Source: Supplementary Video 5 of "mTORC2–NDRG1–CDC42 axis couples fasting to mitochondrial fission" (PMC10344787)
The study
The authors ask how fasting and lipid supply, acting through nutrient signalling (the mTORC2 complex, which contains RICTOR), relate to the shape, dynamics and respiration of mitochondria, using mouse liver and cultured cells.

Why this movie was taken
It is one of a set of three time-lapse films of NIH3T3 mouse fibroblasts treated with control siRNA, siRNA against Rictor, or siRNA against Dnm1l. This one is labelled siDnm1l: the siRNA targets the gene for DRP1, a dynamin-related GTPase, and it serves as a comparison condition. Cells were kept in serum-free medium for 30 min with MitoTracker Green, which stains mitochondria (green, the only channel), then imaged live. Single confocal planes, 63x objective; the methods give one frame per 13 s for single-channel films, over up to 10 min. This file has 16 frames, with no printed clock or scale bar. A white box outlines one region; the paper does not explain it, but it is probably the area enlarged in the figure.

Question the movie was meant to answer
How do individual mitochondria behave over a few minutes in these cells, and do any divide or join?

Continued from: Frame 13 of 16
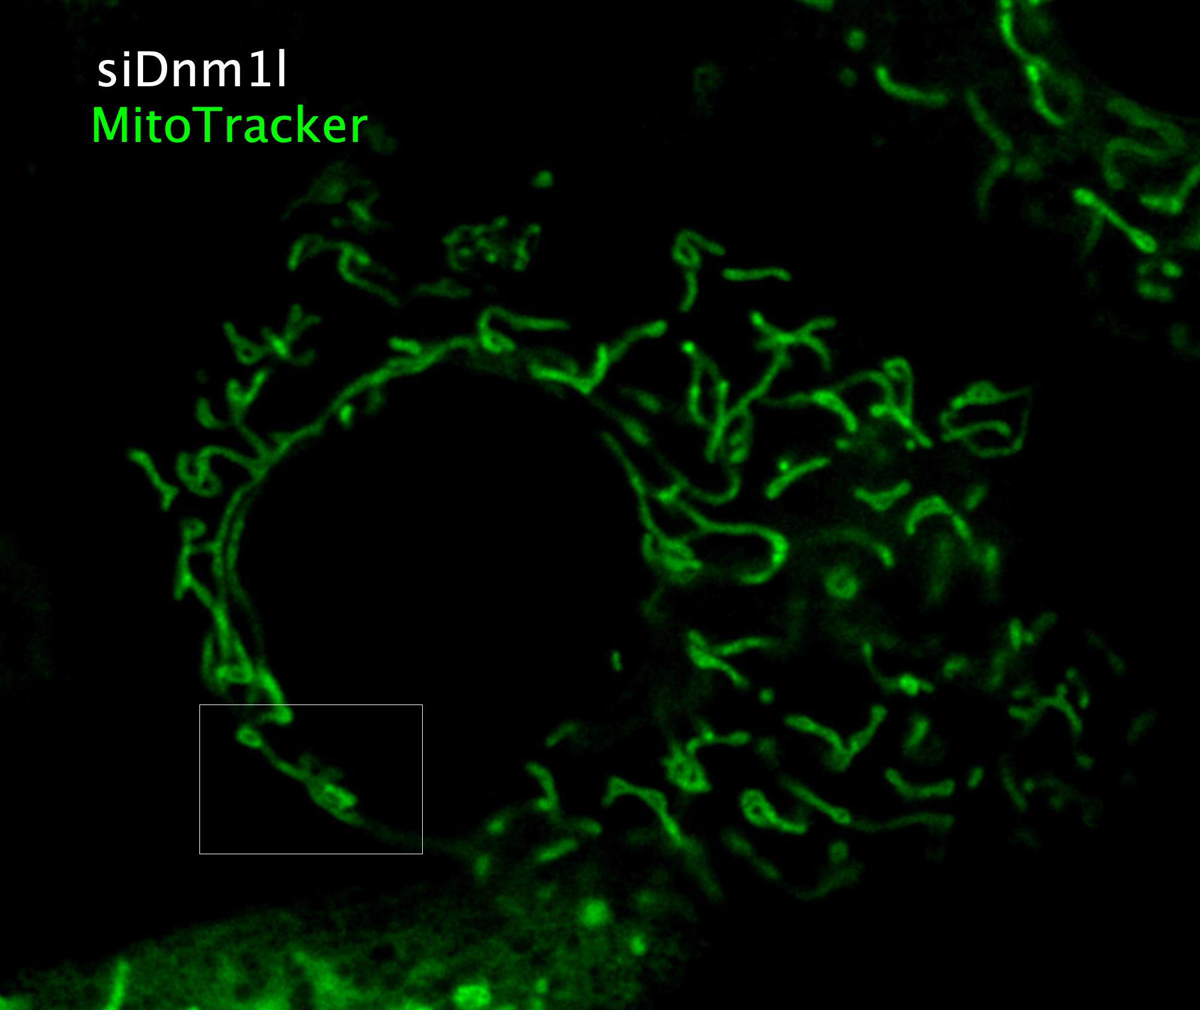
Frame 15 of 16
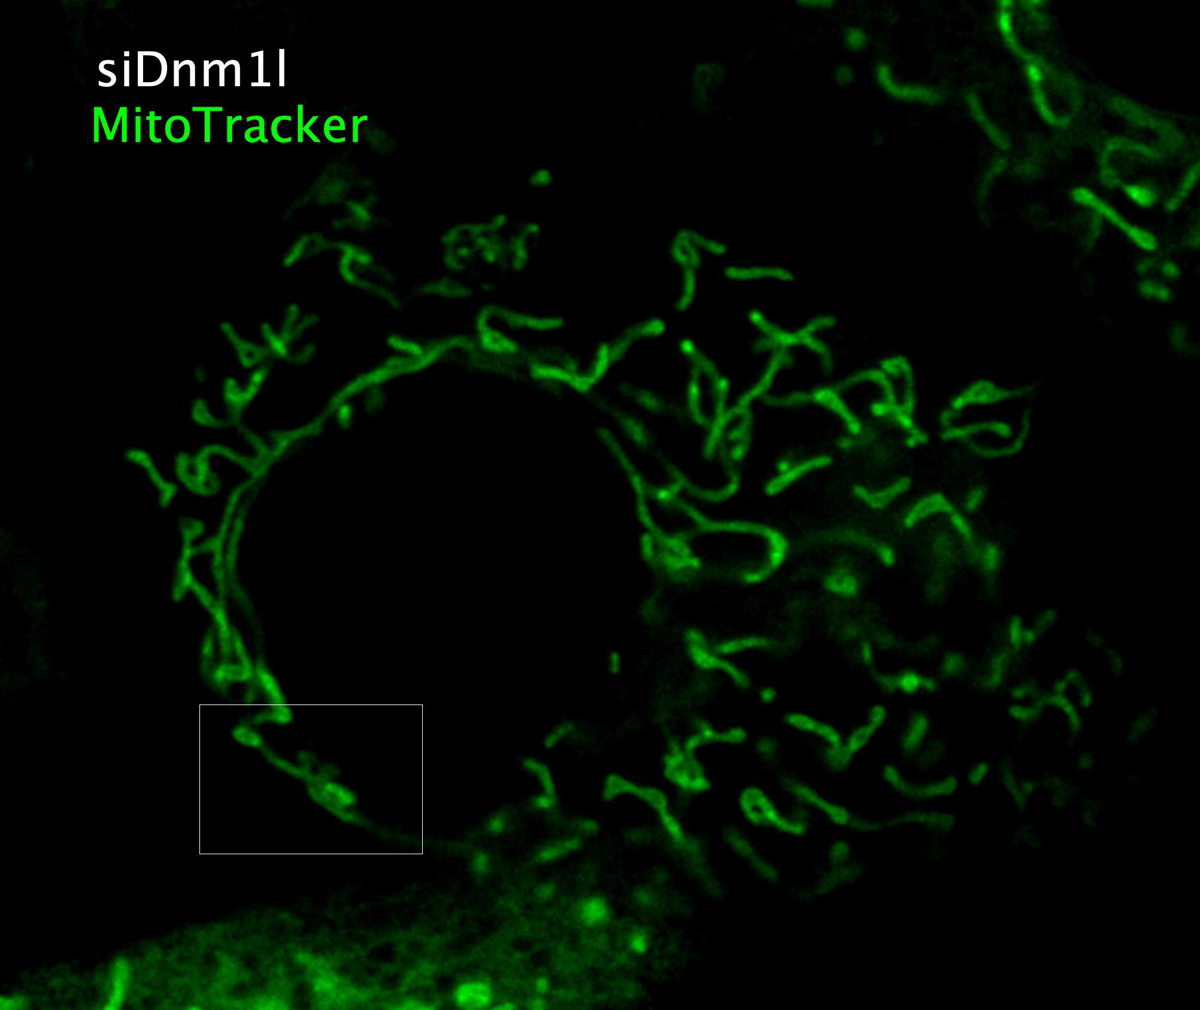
The new link in the box holds: the bulb of the boxed tubule is still bridged to the neighbouring perinuclear tubule about 40 s after the bridge first appeared, and the old strand to the tangle has not returned. A passing touch becomes less likely, so fusion or a stable tethered contact are the better readings, though neither membrane merging nor mixed contents can be seen.

The ring in the cytoplasm beside the nucleus continues to lose its open centre. The hole has been filling gradually, and the ring now flattens into a compact body with only a trace of it. It may be folding, tightening or tilting, or its upper part may be leaving the focal plane. Scission would need a visible break or separated ends, and neither is clear. Some nearby peripheral tubules also fade, which favours a contribution from focus.

In the tangled tubules farther out, a small dot now lies against a tubule end, but contact does not show that membranes have joined. Below the ring, the beaded tubule's foot and the short rod remain continuous, and a clear gap separates them from the V arm. The V-shaped mitochondrion's lower arm remains short of its neighbouring dot, and the boxed swelling keeps its thin connections. Most of the network is still only flexing in place, which fits weakened fission.

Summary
In these fibroblasts, mitochondrial form reflects the balance between DRP1-driven division and fusion by mitofusins and OPA1, known from other work. Motors, cytoskeleton and ER contacts move or hold the tubules. Silencing Dnm1l should weaken division. At 0 s, long tubules wrap the nucleus, alongside hooks, loops and shorter rods. Over about 3 min (15 distinct frames at 13 s; the last frame repeats the one before), most mitochondria flex in place and the overall pattern persists. The main event is in the box. A faint strand joining the upper bulb of the boxed tubule to the perinuclear tangle fades from about 90 s and is gone by about 117 s. At about 143 s a thin bridge joins the same bulb to a neighbouring perinuclear tubule, and it lasts to the end. Elsewhere, a beaded tubule parts from a V-shaped neighbour within the first 13 s, and by about 130 s its lower end runs without a visible gap into a short rod. Another V-shaped mitochondrion opens and reaches toward a dot without visibly merging. The boxed swelling flexes but lasts throughout. The small ring gradually loses its open centre, mostly after 143 s, perhaps by tightening, tilting or leaving focus.

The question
The movie answers this partly. Individual mitochondria mostly bend, pivot and curl locally. The best division candidates are the lost boxed strand (frames 7-10) and the beaded tubule's gap (frames 1-2, narrowing briefly around frame 11 but not clearly rejoining). The best joining candidates are the boxed bridge (frames 11-12, kept to the end) and the beaded tubule's foot with the short rod (frames 8-11); the rod near the hooked tubule above the nucleus stays in close contact without a clear outcome. None proves scission or fusion, because a uniform stain in one plane cannot show mixed contents and loss of focus mimics a break. In the control film of the same set, mitochondria are mostly short rods and dots: relative to tubule width, the longest tenth of connected pieces start at about 16 widths here, 7 in control and 13 with siRictor. That fits weakened fission, and the siRictor cell resembles this one more than the control. These are single cells, single planes, and the knockdown itself is not shown.

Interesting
1. Some tubule ends curl into loops: one beside the left of the nucleus closes gradually (frames 1-15), and one below the V has a small hole at the start that is clear by frame 5. Excess length or self-fusion could cause this. I am fairly sure of the curling, unsure of closure. Fast z-stacks with matrix photoactivation would test continuity, and DRP1 re-expression would test cause.

2. The boxed tubule seems to swap one neighbour for another within about a minute. Fission followed by fusion is a common pair in HeLa cells and mouse embryonic fibroblasts (PMC3359327), but here a tip could instead have slid or tilted from one contact to another. I am sure the strand disappears and the bridge appears, unsure of membrane events. Two-colour matrix photoactivation with DRP1 and mitofusin labels would decide. The thick boxed swelling beside thin tubule could be a loop, a stalled constriction or a dilation; super-resolution or electron microscopy would separate these.

3. The neighbouring cell stays diffusely stained with bright blobs, unlike the tubular cells. It may be damaged, or simply out of focus or heavily loaded with dye. A diffusely stained neighbour also appears in the siRictor film, so it need not come from Dnm1l silencing. I am sure of the difference, not its cause. Viability and membrane-potential dyes, z-stacks and a matrix-targeted protein would test this.

